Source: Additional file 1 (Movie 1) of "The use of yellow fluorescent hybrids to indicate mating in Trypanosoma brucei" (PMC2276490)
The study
The authors co-infect tsetse flies (Glossina morsitans morsitans) with two strains of the parasite Trypanosoma brucei brucei, each carrying a different fluorescent reporter gene, then dissect the flies and examine their organs to find out where, and at which parasite life cycle stage, genetic exchange takes place.

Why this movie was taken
It is live imaging of part of the narrow end of a dissected, intact salivary gland, viewed as a wet mount by fluorescence microscopy with a colour camera. One parental strain (1738) expresses GFP (green), the other (J10) expresses mRFP (red). A cell expressing both reporters would appear yellow. Single panel. The day after infection, frame interval and playback speed are not stated. There is no scale bar; trypanosomes are about 20-30 µm long. The paper does not identify the bright area at the left edge.

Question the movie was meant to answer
Which fluorescence colours do the trypanosomes inside the gland show, and are individual cells free or attached to the gland lining?

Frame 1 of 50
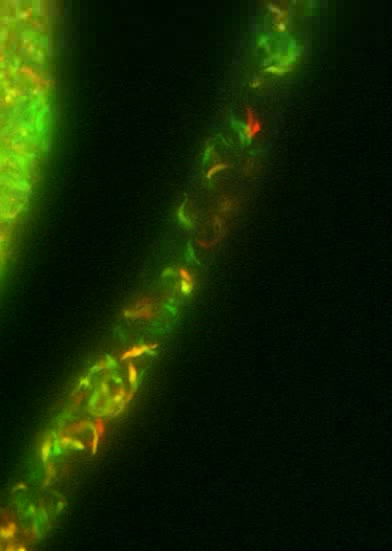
The narrow end of this tsetse salivary gland is colonised by a mixed trypanosome population, and some of its cells appear to carry both parental reporters. The gland is a blind-ended epithelial tube that delivers saliva to the bite. In established infections, epimastigotes anchor to its lining by the flagellum and multiply, then give rise to free metacyclics, which are injected into the next mammal. Earlier work also pointed to the glands as the site of genetic exchange. Here strain 1738 contributes GFP and J10 contributes mRFP, so a cell with both probably arose by mating, whether as a hybrid that inherited both genes or a cell that received both proteins when parents fused.

Slender, curved cells are scattered along the tube: many show GFP alone, a few mainly mRFP, and several both. A single arc-shaped cell in the upper tube and two elongated cells in the lower half carry the two signals along most of their length, which favours co-expression, whereas the body midway that is mRFP-rich at one end and mixed at the other could be two overlapping parasites. Hybrids lacking both reporters would be invisible. Some cells lie near the margins and others across the lumen, but a still frame cannot separate attached from free cells; movement must decide that.

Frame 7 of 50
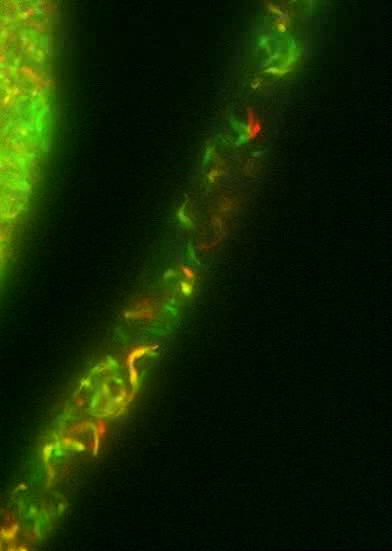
The parasites are alive and flexing, but hardly any travels along the gland, which is what flagellum-anchored cells would do. Trypanosomes swim by bending waves driven by the flagellum; if its membrane is fixed to the epithelium, the beat bends the body without carrying it away. In the upper tube, the co-expressing arc abruptly swings to lie along the tube and shortens to a compact body, probably because it also tilts in depth, while the end nearer the adjacent GFP cell stays put. That looks like a cell hinged at one end. Crowding, or tumbling on the spot as reported for free metacyclics in the thin salivary duct (PMC5570225), could also keep cells in place.

In the lower half, the upper of the two elongated co-expressing cells bends its near end down onto the other, which hardly moves, and together they form one continuous curve. Both carried GFP and mRFP before touching, so this contact did not give them their two signals, and it is no evidence of fusion: they may simply overlap. In the bending cell the two signals move together, strengthening the case for co-expression. Midway down, the mRFP-rich end of the mixed body separates from the rest, favouring two overlapping parasites.

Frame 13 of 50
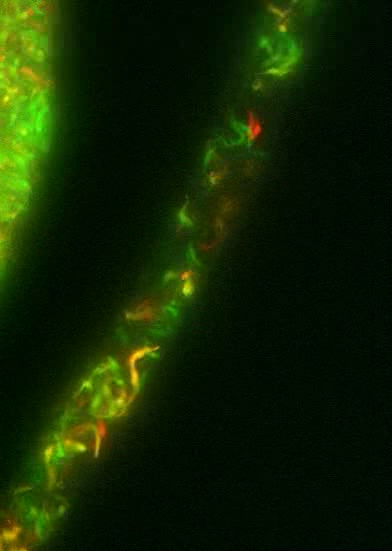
The parasites keep beating in place, and no visible cell leaves its site, which is compatible with anchorage to the gland lining. The compact co-expressing cell in the upper tube changes direction repeatedly, briefly reaches out as a longer body across the tube, and folds up again, all from the same spot. Beside the mRFP-rich cell higher up, a GFP cell changes from a compact bend to a longer, wavier outline, as expected if its flagellum drives bends while part of the body stays held. With no known frame interval, the beat cannot be timed, and packing by neighbours could still restrain free cells.

The GFP cell and its mRFP-rich partner also show what overlap looks like: each keeps its own reporter, with a mixed signal at most where they touch. By contrast, the long co-expressing curve holds GFP and mRFP together along its length throughout. Because it barely moves, this is only a weak further test of co-expression, and it still does not settle whether the curve is one cell or two. Midway down, an mRFP-rich body shortens and closes toward its mixed-signal neighbour, probably by bending or tilting rather than fusing.

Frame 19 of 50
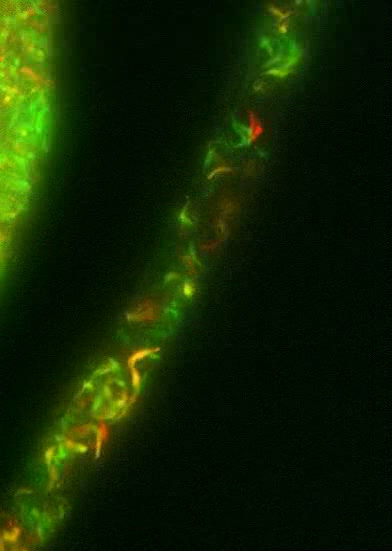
The parasites go on flexing within their own small territories, and two of them now help to resolve earlier ambiguities. In the upper tube, the co-expressing cell that had shrunk to a compact spot extends again at the same site into a slender arc, with GFP and mRFP along most of its length. This supports the idea that it had tilted or bent out of the focal plane, and a single arc carrying both reporters is better evidence of co-expression than a spot, where stacked cells could mix their signals.

Midway down, the mRFP-rich body first stays beside its mixed-signal neighbour, then dims and shifts away toward a GFP cell, while the neighbour keeps both signals. Their closeness was therefore contact or overlap, not fusion. The GFP cell beside the mRFP-rich parasite higher up loses its wavy extension and becomes compact again without leaving, as a tethered, beating cell would. The long co-expressing curve barely moves, so anchorage remains likely but unproven.

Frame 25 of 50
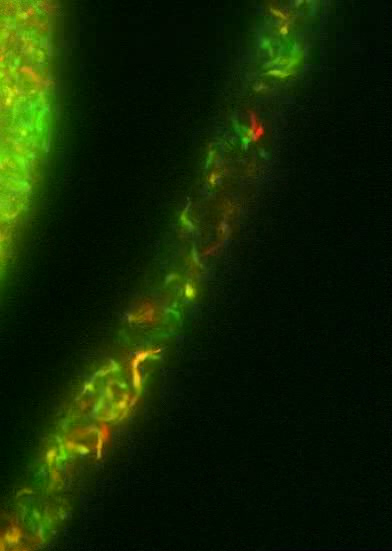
Most parasites continue to flex without leaving their sites, and the co-expressing cell in the upper tube now repeats its earlier behaviour. It holds its slender arc for most of the interval, then abruptly contracts to a compact spot close to the end that had stayed still. Having shortened, extended and shortened again, it is probably swinging its body in and out of the focal plane about a fixed point, as a flagellum-anchored epimastigote could. A free cell confined by its neighbours might do the same.

Midway down, the faint mRFP-rich body beside a GFP cell shifts slightly along it and then fades from view, while the GFP cell remains. It may have tilted or moved deeper into the lumen; this makes it a possible free cell, but a loss of focus is equally likely. The long co-expressing curve thins at its bend and then fills in again, keeping both reporters. A bridge that weakens and returns is what two bodies touching or overlapping would give, although one cell twisting at the bend could look similar.

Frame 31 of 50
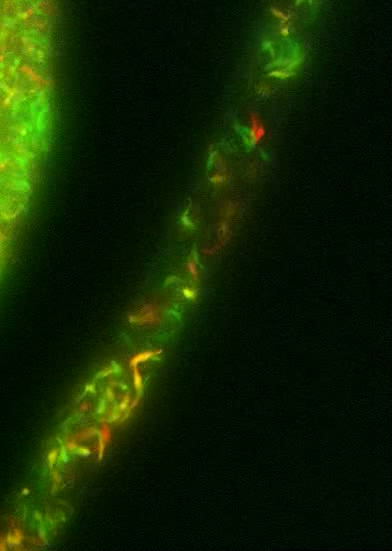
The parasites continue to beat in place, and the mRFP-rich body that faded midway down the tube probably never left. An mRFP-rich body comes back faintly beside the same GFP cell, then brightens and stays there. If it is the same parasite, it had tilted or dipped out of focus and returned, which weakens my earlier suggestion that it might be free. A different cell moving into that spot cannot be excluded.

The co-expressing cell in the upper tube partly unfolds into a short arc and then shortens again without leaving its site, another cycle consistent with a body swinging about a fixed point. Near the lower end, a small arc-shaped cell likewise shrinks to a spot at the same position. The long co-expressing curve flexes slightly at its upper bend, with GFP and mRFP still together. Anchorage gains support from these returns, although the attachment itself is not visible.

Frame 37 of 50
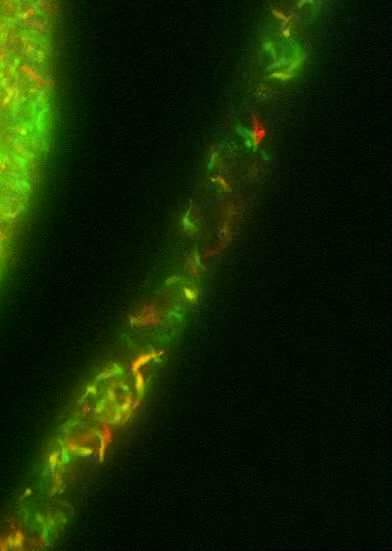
The co-expressing cell in the upper tube goes through its clearest swing yet without leaving its site, as a parasite held at one point and driven by its flagellum would. From a short arc it extends into a slender body along the tube, then hooks and ends up lying obliquely across it. It keeps GFP and mRFP together through these changes of direction, while the adjacent GFP cell stays behind with GFP alone. Chance overlap with that neighbour therefore cannot explain its mixed signal, which strengthens the case that one cell carries both reporters.

Midway down, the mRFP-rich body dims again beside its GFP neighbour, as repeated tilting or a change in depth would produce. The long co-expressing curve flexes slightly at its bend, still without showing whether it is one cell or two. No parasite visibly swims along the gland, so attachment remains the likelier reading, though confinement is still possible.

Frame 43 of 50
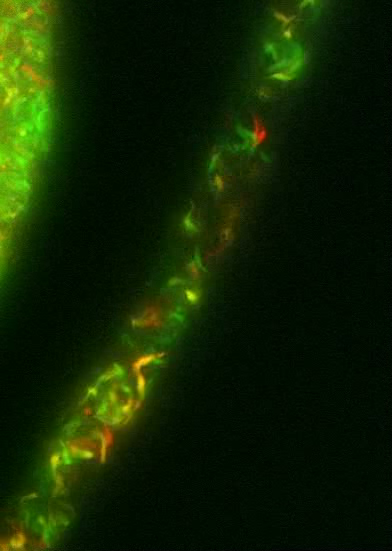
The co-expressing cell in the upper tube swings again, pivoting near one end, which fits a tethered parasite better than a loosely confined or tumbling one. From its oblique position it straightens, then flips through about 40 degrees to lean the opposite way across the tube, and finally shortens to a compact body. Its end nearer the adjacent GFP cell stays in place while the other end sweeps. In anchored epimastigotes the flagellar end is held and the posterior end is free (PMC5570225), so the flagellar end is probably the fixed one here, though the flagellum cannot be seen. Both reporters stay with the cell through the reversal.

In the lower half, the long co-expressing curve thins at its bend until its two limbs almost part, as they were at the start, and a faint bridge still joins them at the end of the interval. Each limb keeps both GFP and mRFP, which favours two co-expressing cells that touch or overlap, although a twist out of focus could thin a single cell. Near the lower end, the small cell that had shrunk to a spot opens into a short arc again at the same site, so its shrinkage was also reversible bending or tilting. No parasite visibly swims along the gland.

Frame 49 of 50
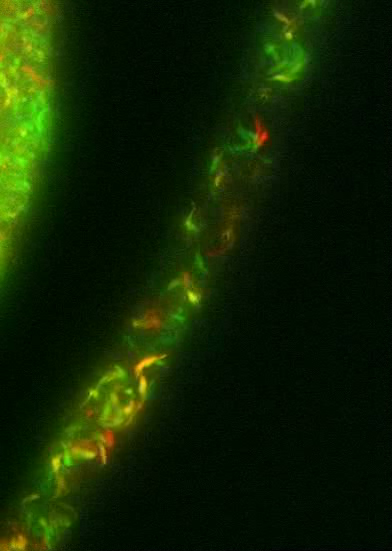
The mRFP-rich body midway down the tube seems to swing back toward the mixed-signal cell it lay beside earlier, so its shift was probably reversible, as expected of a parasite beating around a fixed point. It starts faintly next to its GFP neighbour, is lost for a moment, then reappears as a short streak close to the mixed-signal cell and an arched GFP cell, and all keep their own signals. The brief loss means that a second parasite coming into focus cannot be excluded.

The long co-expressing curve fills in slightly at its bend, then thins again and seems to part into an upper and a lower body, both with GFP and mRFP. Having joined and thinned repeatedly, it looks more like two co-expressing cells in changing contact than one long cell or a fusing pair, although a twist out of focus could also thin the bend. The co-expressing cell in the upper tube swings down along the tube, shrinks to a spot and re-extends into a short arc, with its held end still in place. No parasite visibly swims away, so attachment remains likely, but the anchoring flagella are not resolved.

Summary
The tsetse salivary gland houses a mixed trypanosome population. In established infections, epimastigotes anchor by the flagellum to the epithelium (PMC3928991) and multiply, then produce free metacyclics for transmission. From frame 1, some cells show GFP (strain 1738), some mainly mRFP (J10), and some apparently both. Because each parent carries only one reporter, cells with both probably arose by mating, although no mating is seen.

Throughout, parasites flex without visibly travelling along the gland. The whole tube drifts by about half a visible parasite length and carries them with it, while the bright mass beside it stays put. The co-expressing cell in the upper tube shortens abruptly by frame 4, extends by 19, contracts at 25, and swings through frames 33–41, always with one end in place. Two co-expressing cells bend into one continuous curve by frame 7; the bend thins at 22–23, fills by 26, almost parts at 39–41 and thins again at 49. Both had two signals before touching, so this was probably changing contact or overlap. Midway down, an mRFP-rich body shifts and dims at frame 18, is lost by 25, returns by 31, fades again by 37 and seems to swing back by 49. No frame clock is given, so these rates are unknown.

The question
The movie answers the colour question clearly at the level of signals: GFP-only, mainly mRFP and mixed-signal parasites are all present from frame 1. Co-expression within single cells is well supported, most strongly in the upper tube (frames 1, 19 and 33–41), where one slender cell keeps both reporters while moving separately from its GFP neighbour. Exact overlap in some other cells cannot be excluded.

The attachment question is answered only partly. Staying in place is not enough, because free metacyclics in the thin salivary duct have been seen to tumble on the spot (PMC5570225). Stronger evidence comes from the upper co-expressing cell: one end stays within about a tenth of a body length of the same site, relative to the gland, while the free end sweeps through roughly 100 degrees (frames 1–46). That favours attachment for this cell. For most others, flagellar contacts are not resolved, crowding could confine free cells, and faint or out-of-focus swimmers could be missed.

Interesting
1. Co-expressing parasites differ in their GFP-to-mRFP balance: both limbs of the long curve are richer in mRFP than some mixed-signal cells nearby (frames 1–49). This could reflect unequal expression, or proteins shared during a recent mating; ex vivo, parental gametes exchange both proteins within about half an hour of mixing (PMC3928991). The difference is clear, its cause unknown. Calibrated single-cell fluorescence, followed by cloning and genotyping, would separate inherited genes from transferred protein.

2. Mixed signal makes up most of the bright area in the lower part of this stretch and less than half near the top, where GFP-only cells are commoner. Local mating or clonal growth of attached hybrids could produce such patches. I have low confidence, since the lower part is also more crowded and overlap of parental cells gives mixed signal too (PMC1899512). Mapping whole glands in three dimensions and genotyping cells from each patch would test this.

3. Some parasites form ring-like groups (near the top and in the lower half) that persist throughout. They could be rosettes from local division, or cells lining curved epithelium. Low confidence: projection could create the pattern. Confocal stacks with flagellar and epithelial markers, plus electron microscopy of attachment plaques, would distinguish these.

